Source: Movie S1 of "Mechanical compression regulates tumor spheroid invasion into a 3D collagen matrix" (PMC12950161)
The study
The authors embed spheroids of human breast cells in a 3D type I collagen matrix (3.5 mg/ml) in a shallow PDMS well 115 µm deep. A Transwell insert (porous membrane, 8 µm pores) carrying a 35 g weight is pressed onto the well to apply a constant compression of about 40% strain. Controls carry no load. They image malignant MDA-MB-231 and non-tumorigenic MCF10A spheroids.

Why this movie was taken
It shows the outside of MDA-MB-231 spheroids and the surrounding collagen. It is brightfield, with no fluorescent marker shown, using a 20X objective focused on the middle plane of the spheroid. Two recordings are joined one after the other: first control, then compressed, each named by a yellow label. They show different spheroids, and the clock (hours:minutes) should restart at the join. Images were taken every 10 min for about 16 h; time zero is the start of imaging, about 2 h after the collagen set. Spheroids are roughly 200 µm across; no scale bar is visible in the frames supplied.

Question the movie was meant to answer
Does a constant compression change the spheroid's outline or the behaviour of cells at its border with the collagen, and if so, when?

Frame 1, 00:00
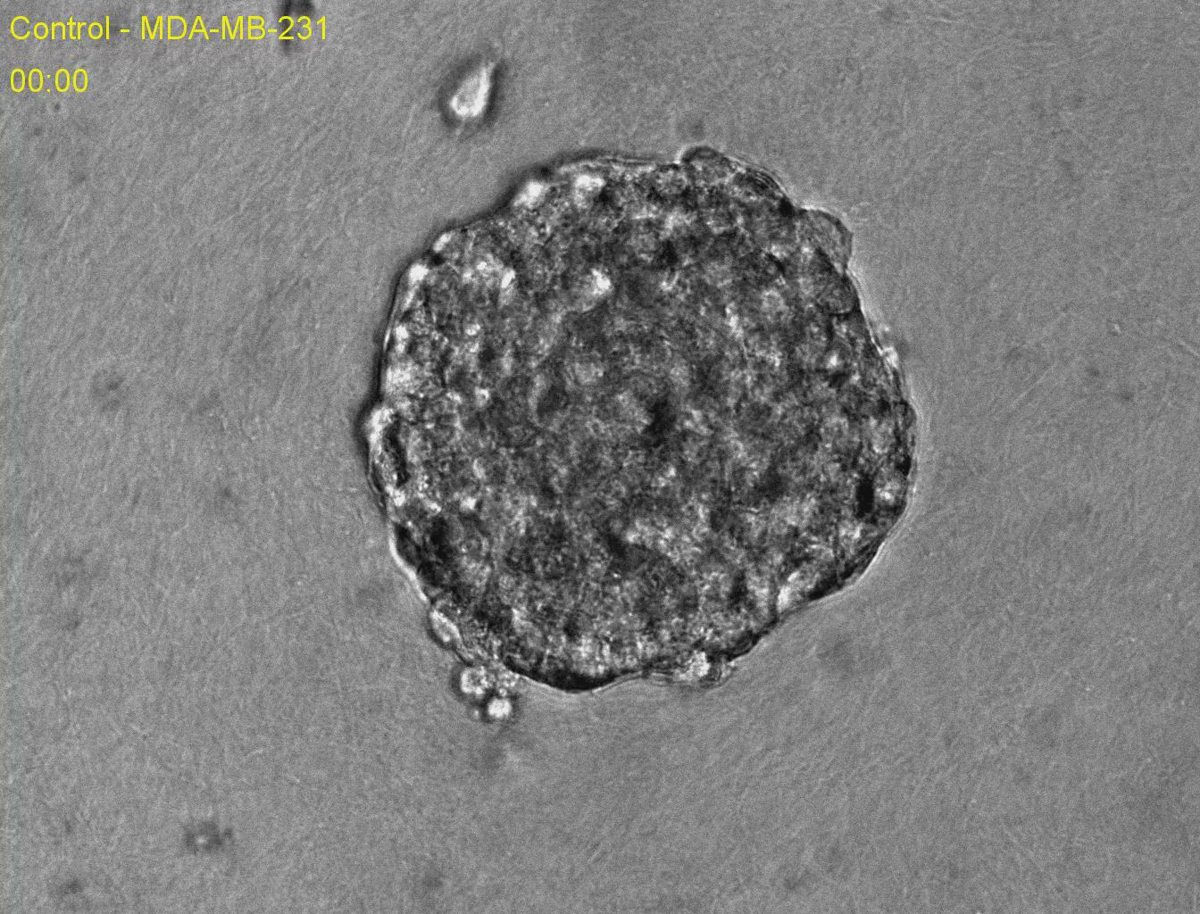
This is a tumour-like cluster of MDA-MB-231 cells held in fibrillar type I collagen, here without load. From other work, these triple-negative cells are mesenchymal-like: they make little E-cadherin, so they cohere loosely, and they can grip collagen through integrins, pull on fibres with actomyosin and cut them with matrix metalloproteinases such as MT1-MMP. A border cell that invades typically extends a protrusion, deforms or digests the gel ahead of it, and then squeezes its nucleus through. The experiment asks whether a steady squeeze shifts the balance between cohesion, which keeps cells in the mass, and traction and protrusion, which draw them out. This control gives the unloaded baseline.

About two hours after gelation, the spheroid is still compact and not visibly invading. Its border cells lie mostly flattened along the collagen, giving a nearly continuous, rounded edge with a few shallow bulges, and none sends a long process into the gel. A few small, rounded bodies cling to the outside at one spot, probably loosely attached or dying cells, and one tapered cell sits separately in the gel; a single frame cannot show whether it migrated there. The surrounding collagen looks finely fibrous, without obvious bundles radiating from the spheroid, so strong traction has probably not yet reorganised it.

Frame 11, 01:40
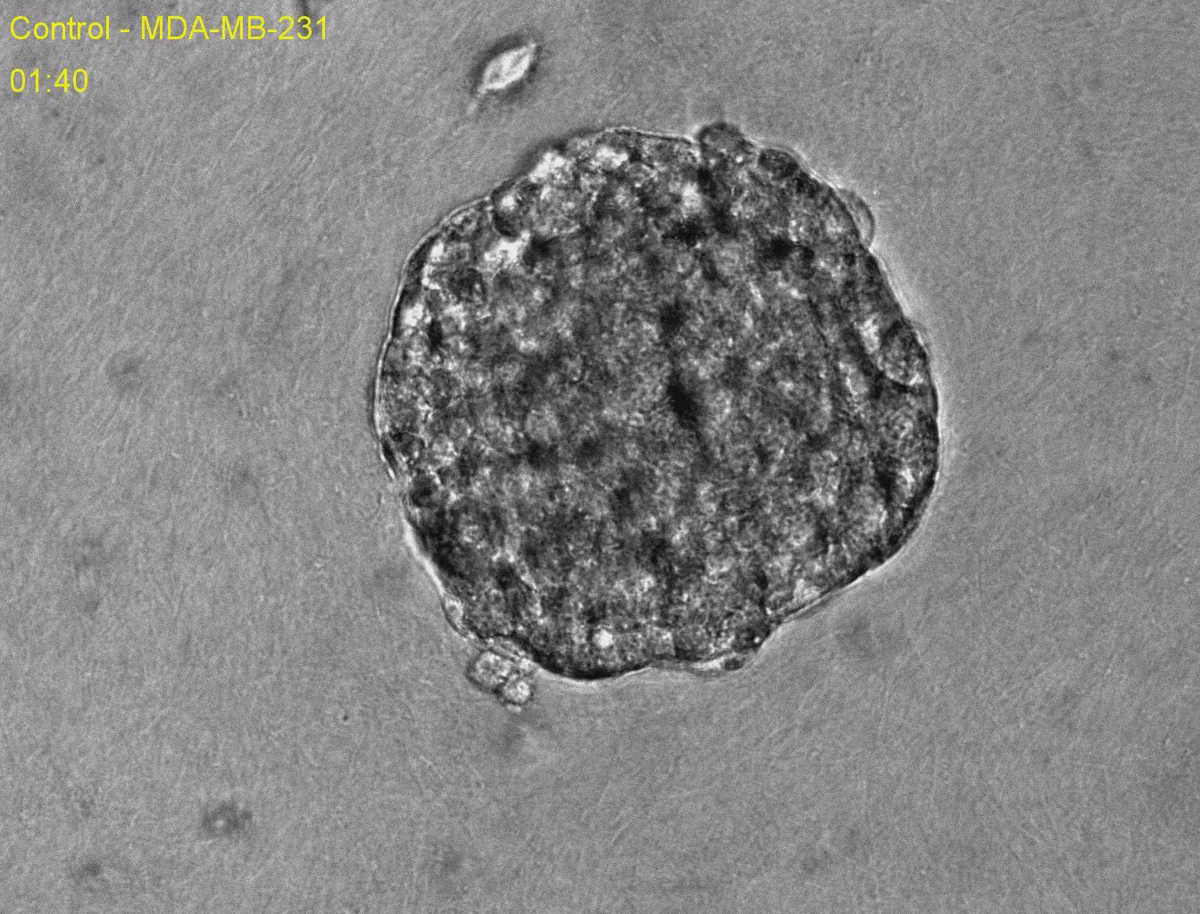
The unloaded spheroid is rearranging while staying together, with no invasion yet. Its border cells settle more tightly along the collagen, so the edge that had been knobbly with rounded cells, especially on the side facing away from the broad right flank, becomes a thinner, smoother rim. The mass widens by only about 3%, too little to separate slight spreading from a small focus shift. Inside, the pattern of cells keeps reshuffling, probably because weakly cohesive cells slide past one another.

A few border cells still bulge outward as smooth, blunt domes, and one near the upper right becomes clear and thin-edged. These resemble blebs or rounded cell fronts, but none grows into a sustained process.

The separate cell changes from a teardrop to a spindle and puts out a fine process toward the spheroid, showing that it is alive and probably gripping fibres, though it has barely moved through the gel. The clinging bodies stay attached but look less bright and rounded, so some may be living cells. The collagen shows no obvious new alignment.

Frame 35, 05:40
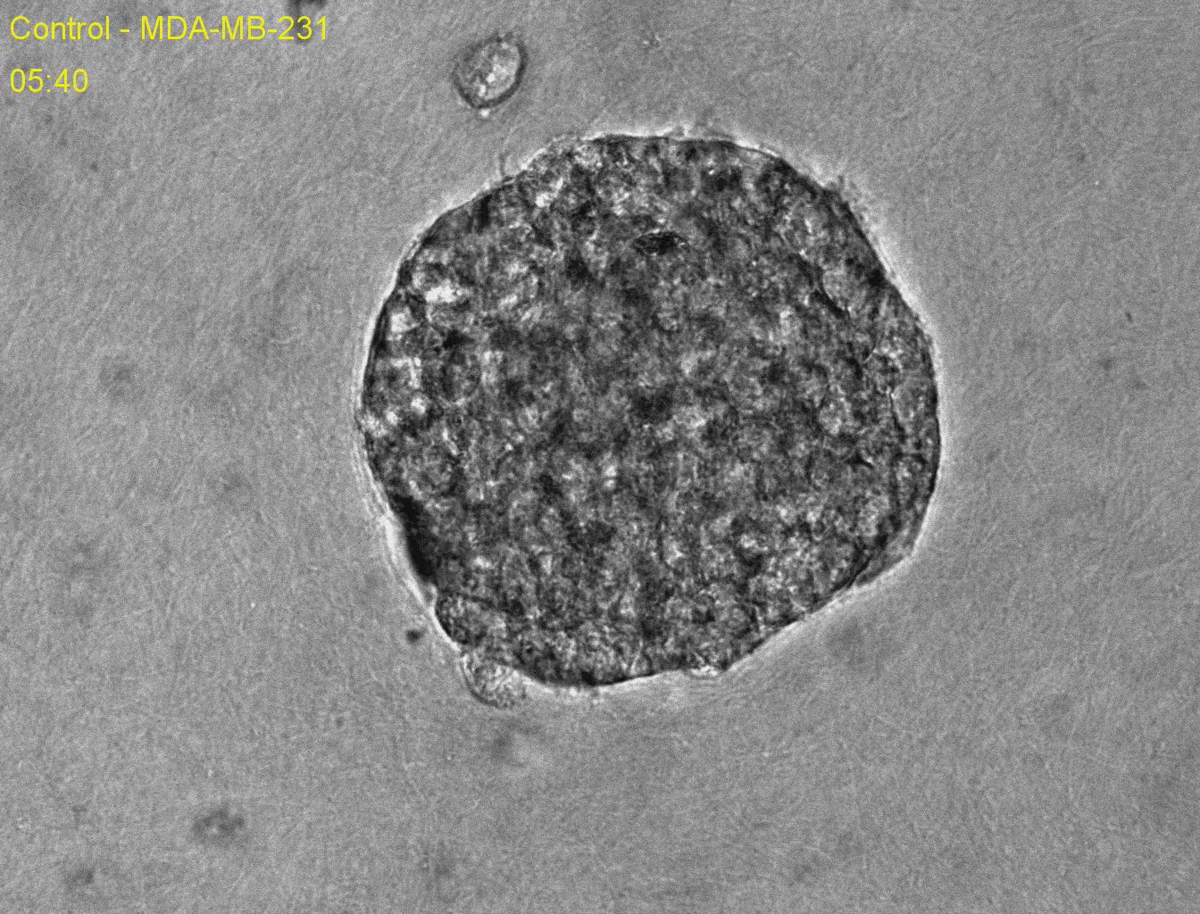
The unloaded spheroid continues to smooth its border rather than invade. The remaining domes along its upper edge flatten into a nearly continuous rim, and the mass widens by another 3% or so without getting taller. Border cells are probably spreading along the collagen while cortical tension and residual adhesion hold them in. Cells inside keep changing places, so cohesion still permits movement. A few hair-fine spikes now stand out from the upper border, possibly early filopodia or tugged fibres, but no cell body follows them.

The clear dome at the upper right gives way by 02:20 to a clump of small granules, which later thins out. It was therefore more likely a bleb or a dying cell breaking up than the advancing cell front I had allowed for. The clinging bodies flatten into one low dome against the spheroid, as living cells would when adhering.

The lone cell retracts its processes and becomes oval by about 03:40. It stays that way for two hours without dividing, so it has probably lost polarity and grip rather than entered mitosis.

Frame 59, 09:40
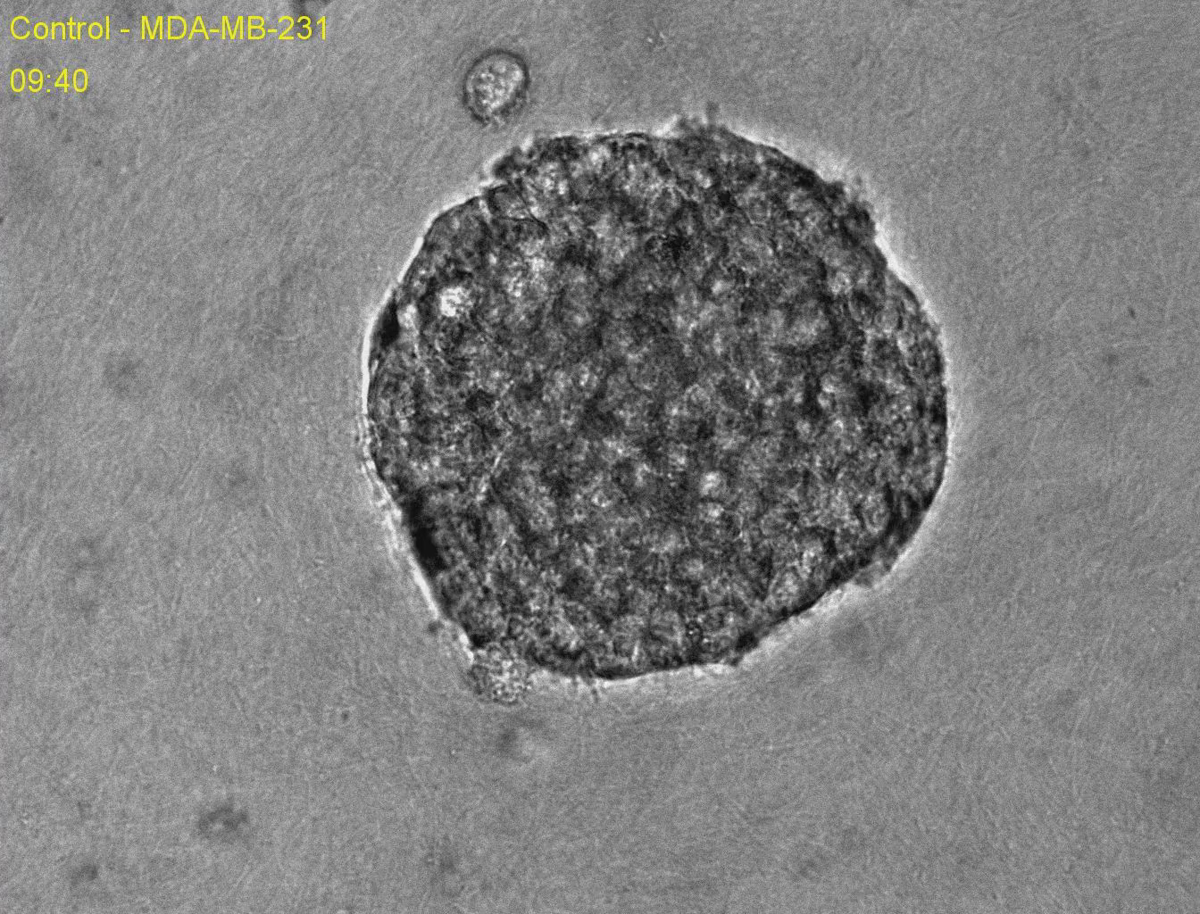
The unloaded spheroid's border is becoming active again, so the smoothing I described has stopped and partly reversed. Border cells begin to push out a small knob on the upper left by 07:00, which grows into a short shelf with a notch beside it by 09:40. Short, ragged tufts also thicken at the top and upper right, and a few fine spikes appear along the lower edge. These are probably actin-based protrusions probing and gripping the collagen. No cell body follows, and overall size barely changes, so cohesion and gel confinement still hold the mass together. The collagen shows no clear radial bundles.

Inside, the texture keeps changing, but a dark patch near the top and a bright one on the left largely hold their places, so mixing is local and slow.

The clinging dome turns granular, weakening my reading of it as healthy adhering cells; it may be degenerating. The lone cell stays rounded and undivided, with a small tuft toward the spheroid and only a few micrometres of displacement.

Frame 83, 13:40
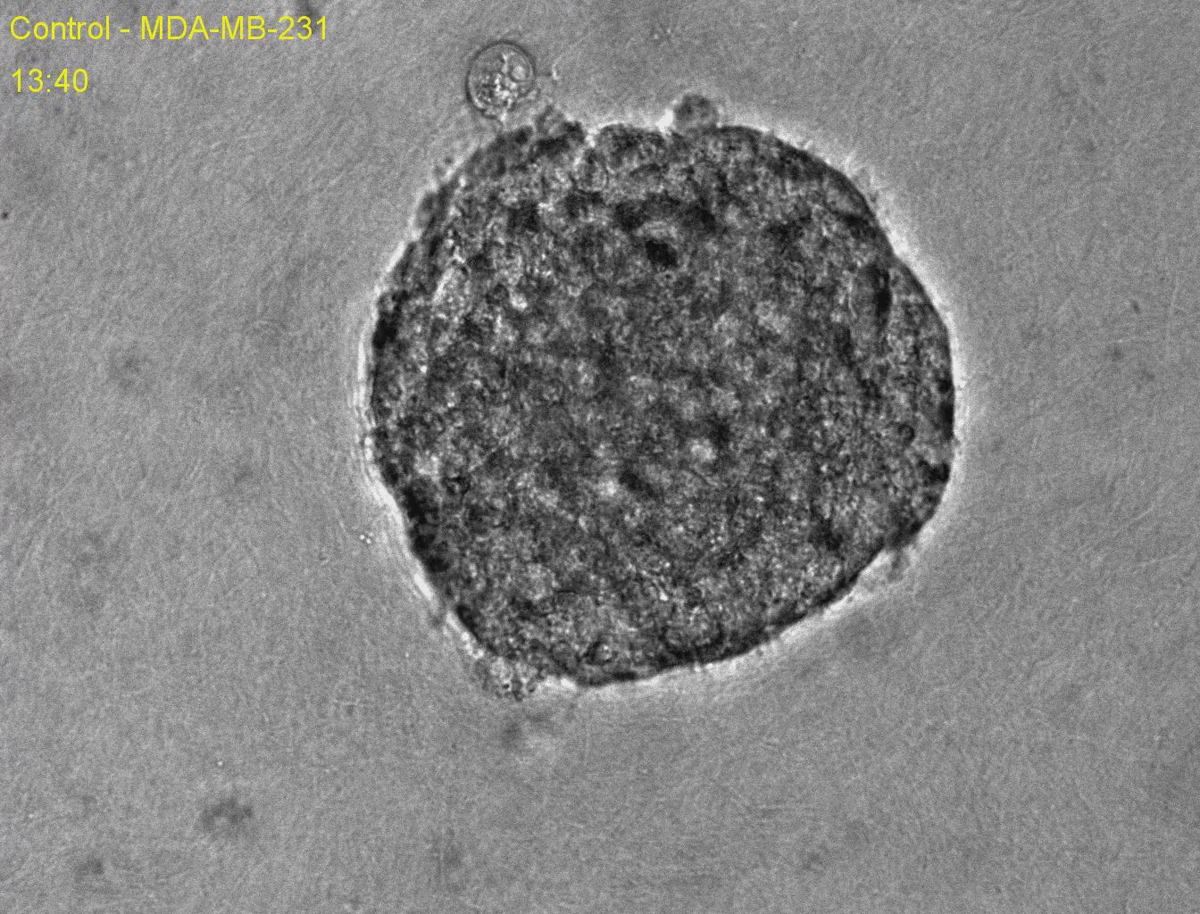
The unloaded spheroid now probes the collagen further, but its border cells do not follow through into invasion. The clearest attempt is on the lower left flank: a thin, beaded process emerges by 10:20, reaches about 35 µm by 11:40 to 12:20, shortens by 13:00 and is gone by 13:40, leaving only specks. A cell probably extended it along a fibre and withdrew it when grip or a passable path failed, though a brittle, fragmenting process would look similar.

More durable are the blunt buds. The tuft at the top rounds into a roughly cell-sized knob by 11:40 and stays put, while the upper-left shelf becomes several lumps. These may be whole cells bulging out, or large blebs. Width changes by under 2%, so the mass still holds together.

The lone cell swells, with a clear rim around clumped granules, suggesting injury or death rather than simple loss of polarity. The clinging dome shrinks, consistent with degeneration. Inside, the dark patch persists while the bright left one disperses.

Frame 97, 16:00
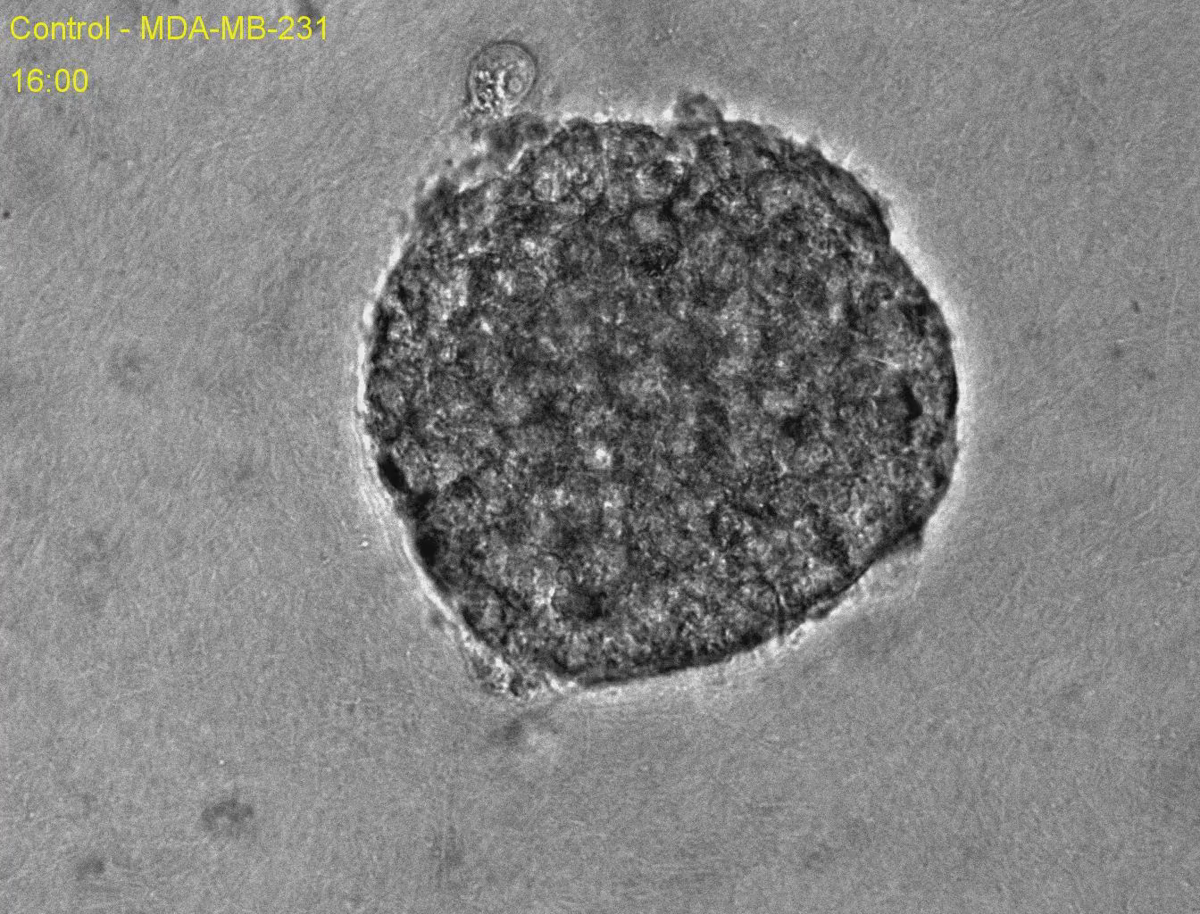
The unloaded spheroid loosens locally at its border but still does not invade. On the upper-left flank, border cells that had formed a few lumps bulge further through 14:30 to 15:40, and by 16:00 they make a ragged fringe of dark, rounded bodies roughly 10-20 µm deep. With little E-cadherin to hold them, these may be cells partly slipping out of the mass. Their blunt shape, with no long leading process, fits blebbing or shedding equally well. The bud at the top stays anchored and becomes more irregular, and fine spikes persist along the upper-right border without a cell body following.

Elsewhere the rim stays closed and the spheroid widens by less than 2%, so the control ends these 16 hours with probing and local loosening, without invasive strands or obvious radial collagen bundles. The dark patch inside persists but softens, consistent with slow mixing.

The lone cell's granules collapse to the side facing the spheroid, beside a clear vesicle, which strengthens the case that it is dying.

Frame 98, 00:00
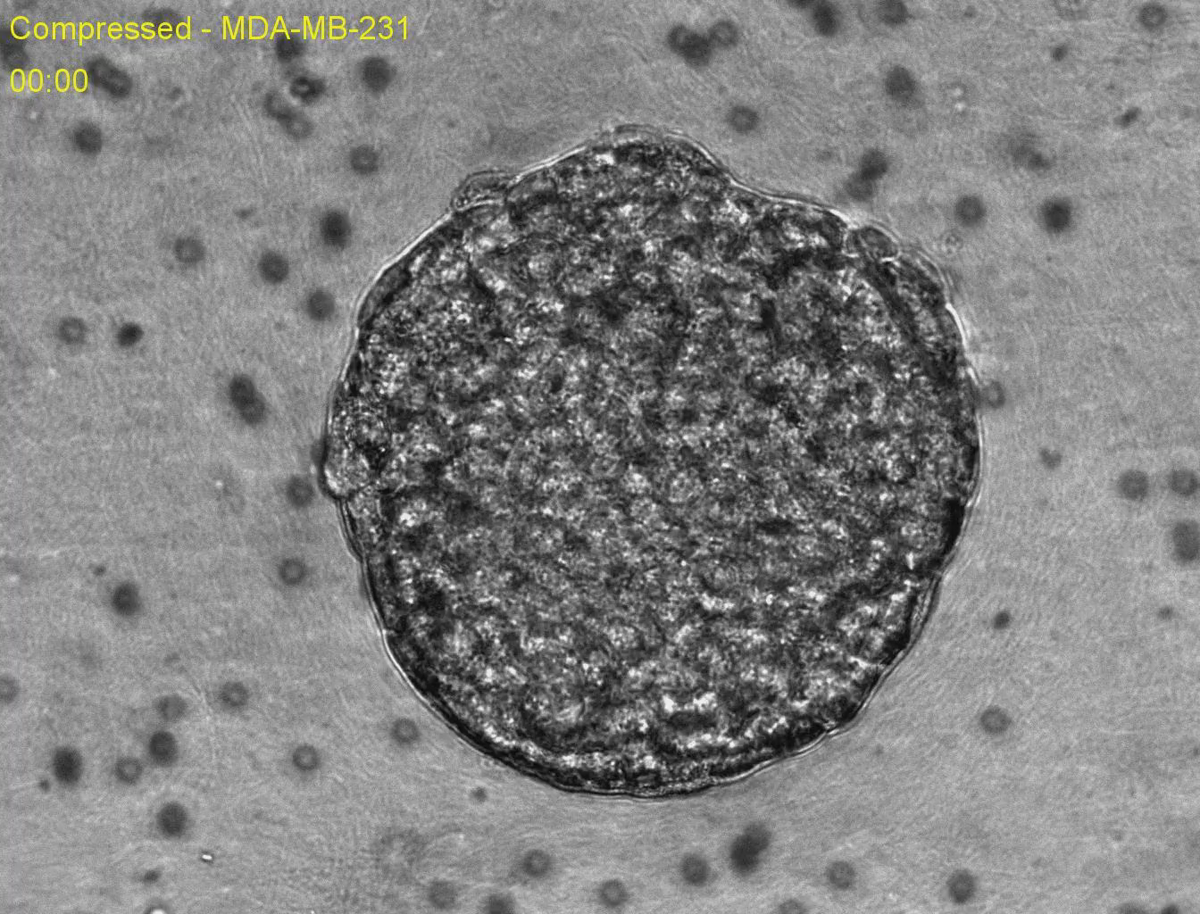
This is a different MDA-MB-231 spheroid, now under the weighted insert, so its differences from the last control frame are not a response over time. The out-of-focus dark discs scattered through the field are probably the insert's 8 µm pores rather than cells, and they place the membrane over the spheroid.

At the start of imaging the squeezed spheroid is intact and not invading. Its border cells lie flattened in a thin, nearly continuous rim, broken by a broad lobe at the top, a low dome beside it and a small bulge on the left flank. No process enters the gel, and the fine collagen shows no clear radial bundles.

This spheroid is about 17% wider than the control was at the same clock time, and about 9% wider than the control at 16:00. Vertical flattening would produce such a difference, and the study's compressed MCF10A spheroid is likewise about 20% wider than its control, but with one spheroid each starting size could explain it too. Load has probably already strained cell cortices and collagen. Any later protrusion should be judged against this smooth edge and its existing bulges.

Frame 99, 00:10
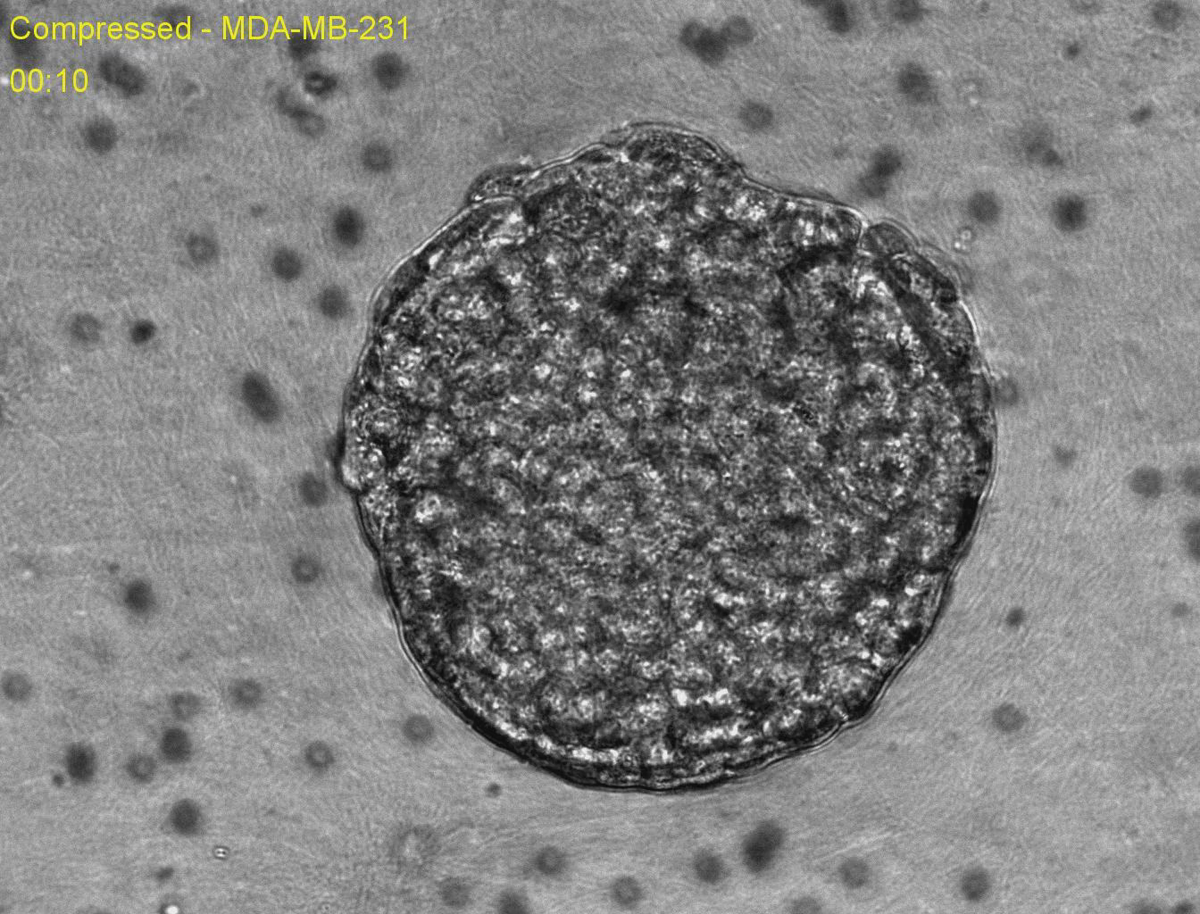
The compressed spheroid holds its shape over these ten minutes. Its width and height stay within about 1%, and its border cells still form a nearly closed rim with no process entering the collagen. Any large, rapid flattening had therefore probably finished before imaging began, leaving slower viscous relaxation of cells and gel too small to see here. The spheroid and the membrane pores shift together by almost the same amount, so this is drift of the whole sample, with no sign of the spheroid sliding under the insert.

The broad top lobe and left bulge persist. On the upper-right shoulder, the rounded, clear border cell looks darker and flatter beside a sharper cleft, and the low dome near the top looks more granular. These cells may be adjusting their shape or contacts, but the interior has also come into slightly different focus, which could produce the same changes. Neither counts yet as a response to load.

